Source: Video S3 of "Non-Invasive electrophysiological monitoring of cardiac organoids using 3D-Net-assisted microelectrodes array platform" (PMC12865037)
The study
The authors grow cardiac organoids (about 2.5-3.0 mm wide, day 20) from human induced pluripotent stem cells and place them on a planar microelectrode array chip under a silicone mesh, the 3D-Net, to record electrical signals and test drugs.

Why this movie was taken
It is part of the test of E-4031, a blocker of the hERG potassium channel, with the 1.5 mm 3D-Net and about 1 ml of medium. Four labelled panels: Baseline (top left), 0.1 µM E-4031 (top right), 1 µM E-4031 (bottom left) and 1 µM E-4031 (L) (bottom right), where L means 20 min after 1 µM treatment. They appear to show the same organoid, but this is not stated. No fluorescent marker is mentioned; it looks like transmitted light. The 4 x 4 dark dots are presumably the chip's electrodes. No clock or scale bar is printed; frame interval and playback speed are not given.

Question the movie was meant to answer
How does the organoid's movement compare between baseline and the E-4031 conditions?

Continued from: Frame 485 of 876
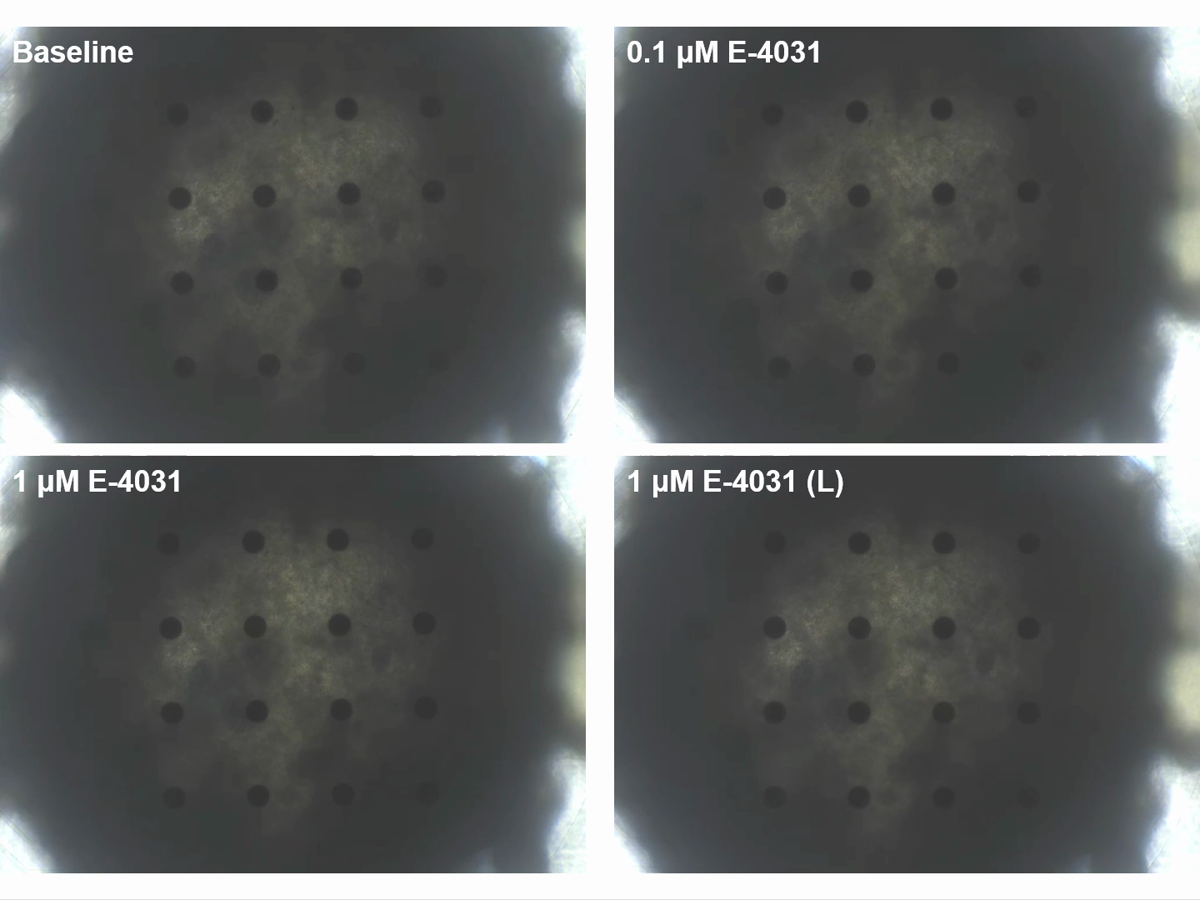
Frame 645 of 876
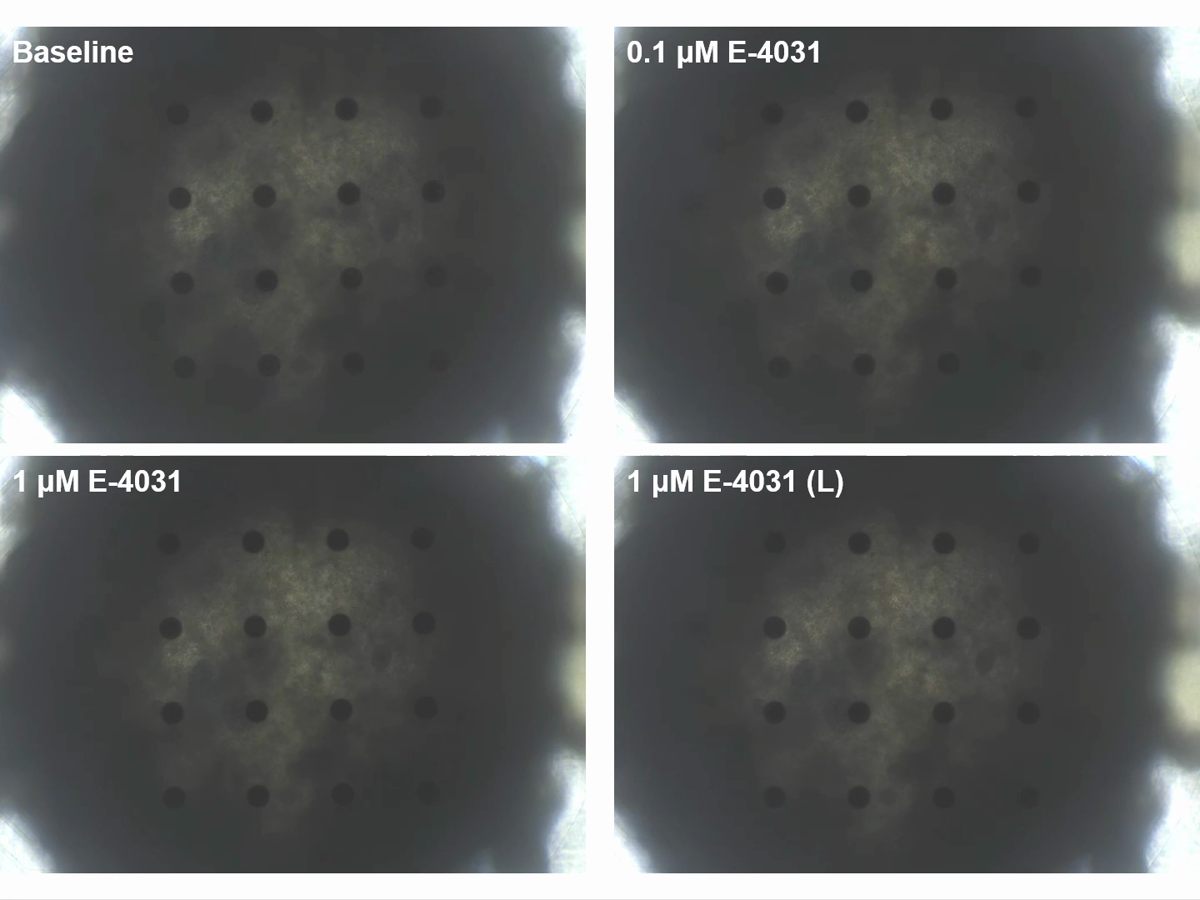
The organoid beats four times at baseline from frame 485 to 645 and three times in 0.1 µM E-4031, where a further twitch is just starting at frame 645. Acute 1 µM again gives only one, at about frame 554, roughly 148 frames after the last. The late 1 µM recording has now passed 645 frames without a visible contraction, a span in which the untreated organoid beats about sixteen times. That makes a merely unlucky starting phase very unlikely: by this stage the tissue has either stopped beating or beats extremely rarely.

In other work, 5 µM E-4031 rapidly depolarised 13 of 21 hiPSC-derived beating clusters until they became inexcitable [PMC3396384], because IKr largely sets their resting voltage. The same process may operate here at a lower dose and longer exposure. It remains a guess, since arrest by lost pacemaking at a normal resting voltage would look identical.

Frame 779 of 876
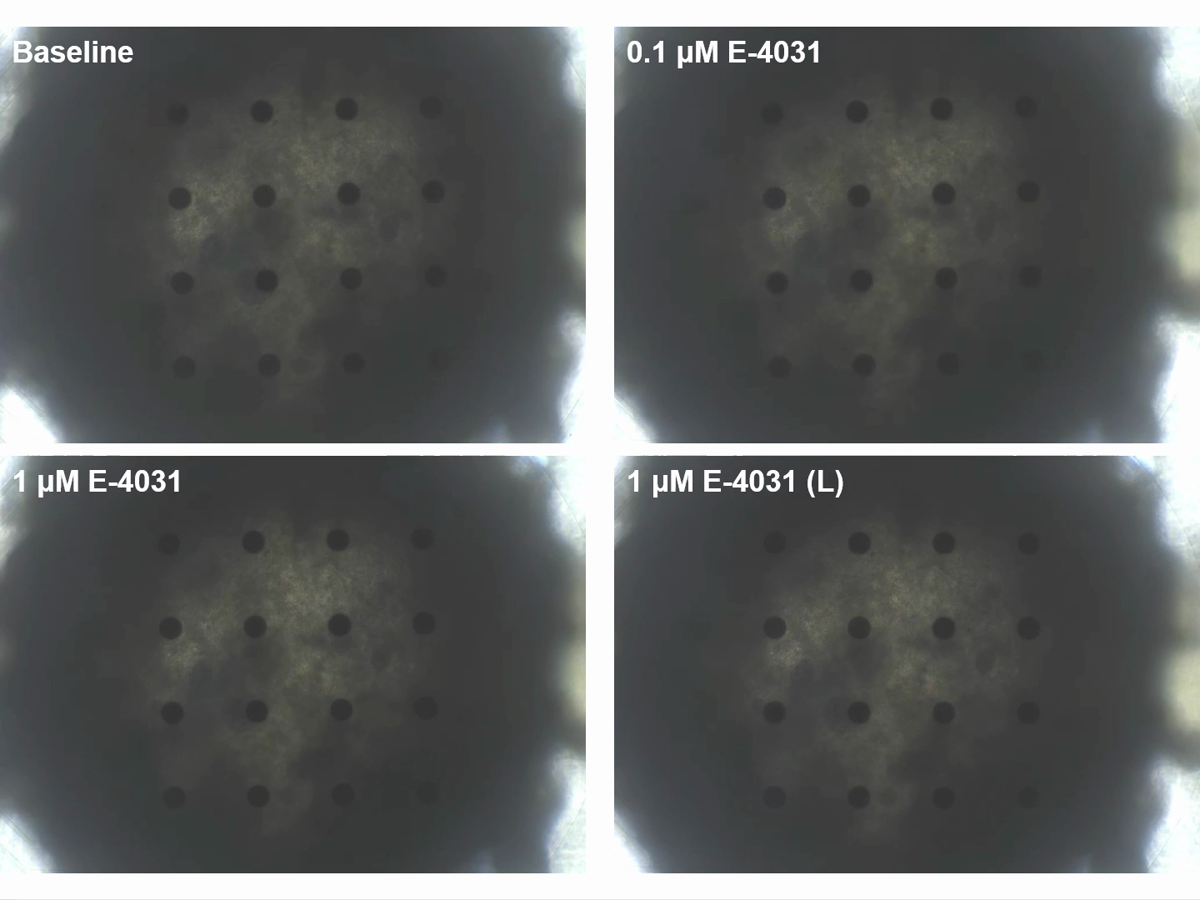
The organoid beats on at baseline, with twitches near frames 662, 704 and 745 and another starting at frame 779. In 0.1 µM E-4031 it contracts near frames 649, 691, 733 and 775, so at frame 779 it is part-way through relaxing, which explains the slightly altered clarity of its pale central tissue. Acute 1 µM produces a single twitch at about frame 755, some 201 frames after the last, and the late recording stays still.

The same tissue landmarks lie beside the same electrodes in every recording, so the organoid has apparently kept its place on the chip, probably helped by the mesh. During each beat one side of the margin draws in while the opposite side shifts slightly outward, and the tissue over the electrodes moves little. The organoid therefore seems to be pulled sideways within its restraint as well as shortening, so the distance moved is only a rough guide to force.

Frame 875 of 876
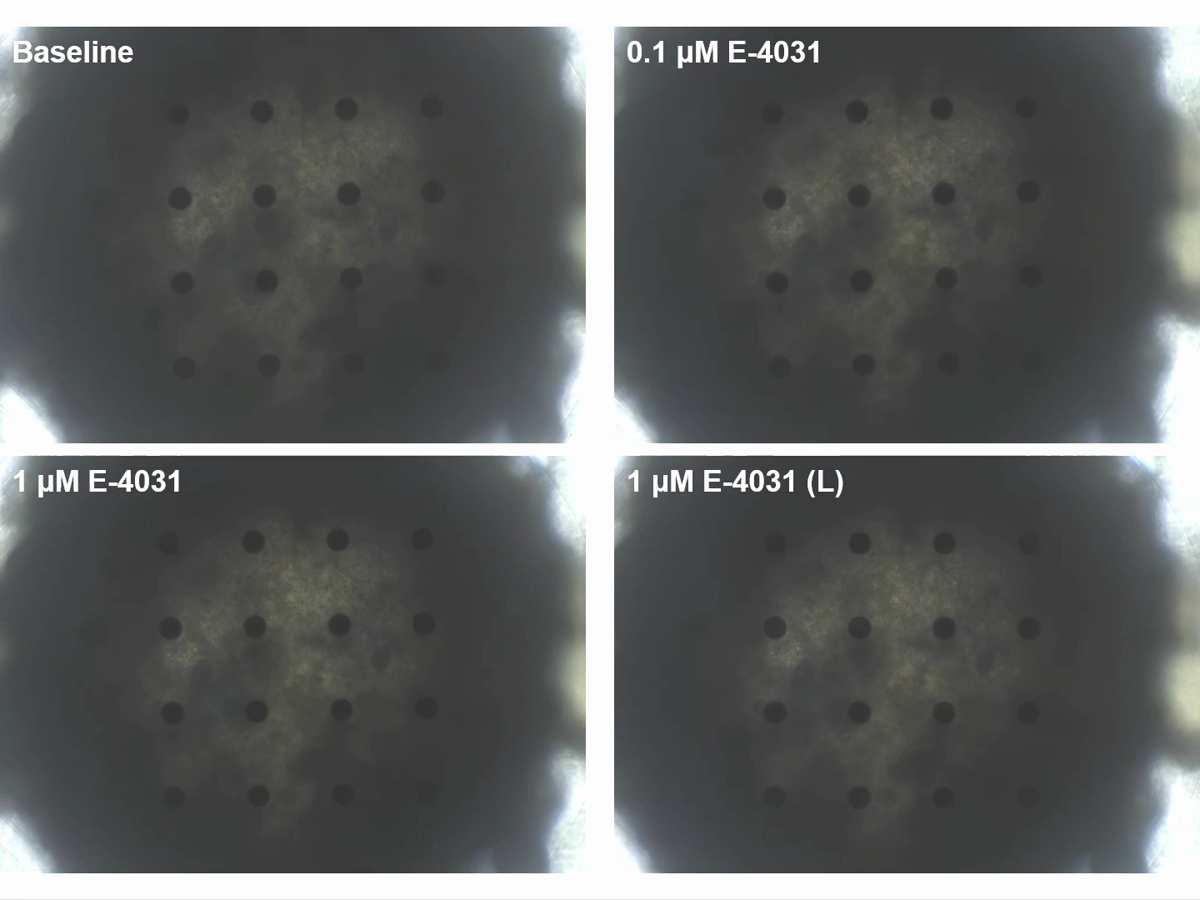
The organoid ends with its rhythm graded by E-4031. From frame 779 it beats near frames 785 and 826 at baseline, with another twitch at about 863, and near frames 818 and 859 in 0.1 µM. Acute 1 µM gives one more, at about frame 847, only some 92 frames after the last. The late recording shows none. The baseline, acute and late 1 µM clips jump back to their opening state near frames 867, 869 and 851, so a second baseline movement just after is a replay and not an early beat.

Taken over the whole recording, each twitch lasts about 6.5 frames at half height at baseline and about 8 in both 0.1 and acute 1 µM. A longer contraction is what prolonged action potentials should give, since calcium entry would last longer. So partial block may stretch each beat with little change in rate, while the higher dose makes beats rare and then apparently stops them. The action potentials themselves are not visible here.

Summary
The organoid beats at baseline, in 0.1 µM E-4031 and, rarely, in acute 1 µM, but shows no beat in the late 1 µM recording. Each beat draws one side of its margin in and releases it within about 10–14 frames. Baseline and 0.1 µM each give 21 complete twitches by frame 860. They come about 41 frames apart at baseline and 43 at 0.1 µM, with little variation. Acute 1 µM gives six, near frames 42, 265, 406, 554, 755 and 847, with gaps of about 92 to 223 frames. The late recording shows none in about 850 frames, after which its clip restarts; the baseline and acute 1 µM clips also restart, near frame 868.

In such tissue generally, an action potential spreads through gap junctions, calcium activates myosin, and calcium removal permits relaxation. Potassium current through hERG helps repolarise the cells for the next beat, and with little IK1 they depend on it heavily.

The tissue over the electrodes moves little in any condition. Gross structure is preserved throughout.

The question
Movement changes with dose. At 0.1 µM the organoid beats only about 5% more slowly than at baseline and its margin moves as far, but each twitch lasts longer, about 8 frames at half height against 6.5. Acute 1 µM slows beating about fourfold on average and makes it irregular, and the margin moves about half as far. In the recording labelled as 20 minutes after 1 µM, visible beating is absent. This fits progressive loss of IKr: first longer contractions, then failing automaticity. In other work E-4031 prolonged action potentials in hiPSC-derived clusters and left many depolarised and inexcitable [PMC3396384], and stem-cell-derived heart aggregates became arrhythmic or stopped at 0.5–0.7 µM [PMC4771667]. The limits are that this is apparently one organoid, there is no untreated recording of matching age here, and the frame rate is unknown, so only relative times are safe. In the study's other movies, beating at baseline and in 0.1% DMSO is regular and similar, about 31 frames per beat, while the panel labelled ISO beats about every 16 frames against 37 at its baseline. A loss of beating is therefore not a general feature of these recordings.

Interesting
First, the late stillness could be arrest in a depolarised state, loss of pacemaking at a normal resting voltage, or electrical beats too weak to move the tissue. I am confident that visible motion is absent, and unsure why. A small sustained shortening also cannot be excluded, because the chip was turned slightly in view for that recording. The field potentials, an electrical stimulus and drug washout would separate these.

Second, acute 1 µM twitches are smaller even though long rests should give calcium stores time to refill. Reduced calcium entry from partly depolarised cells, or fewer cells taking part, could explain it. Focus and mesh restraint might also contribute, so my confidence is moderate. Calcium imaging alongside margin motion would test it.

Third, beating quickens slightly within each clip, from about 43.7 to 42.4 frames per beat at 0.1 µM and from about 41.4 to 40.7 at baseline. Because untreated tissue does it too, warming or disturbance from handling seems more likely than changing drug exposure, but the baseline shift is small. A longer timestamped recording at controlled temperature would show whether it is real.

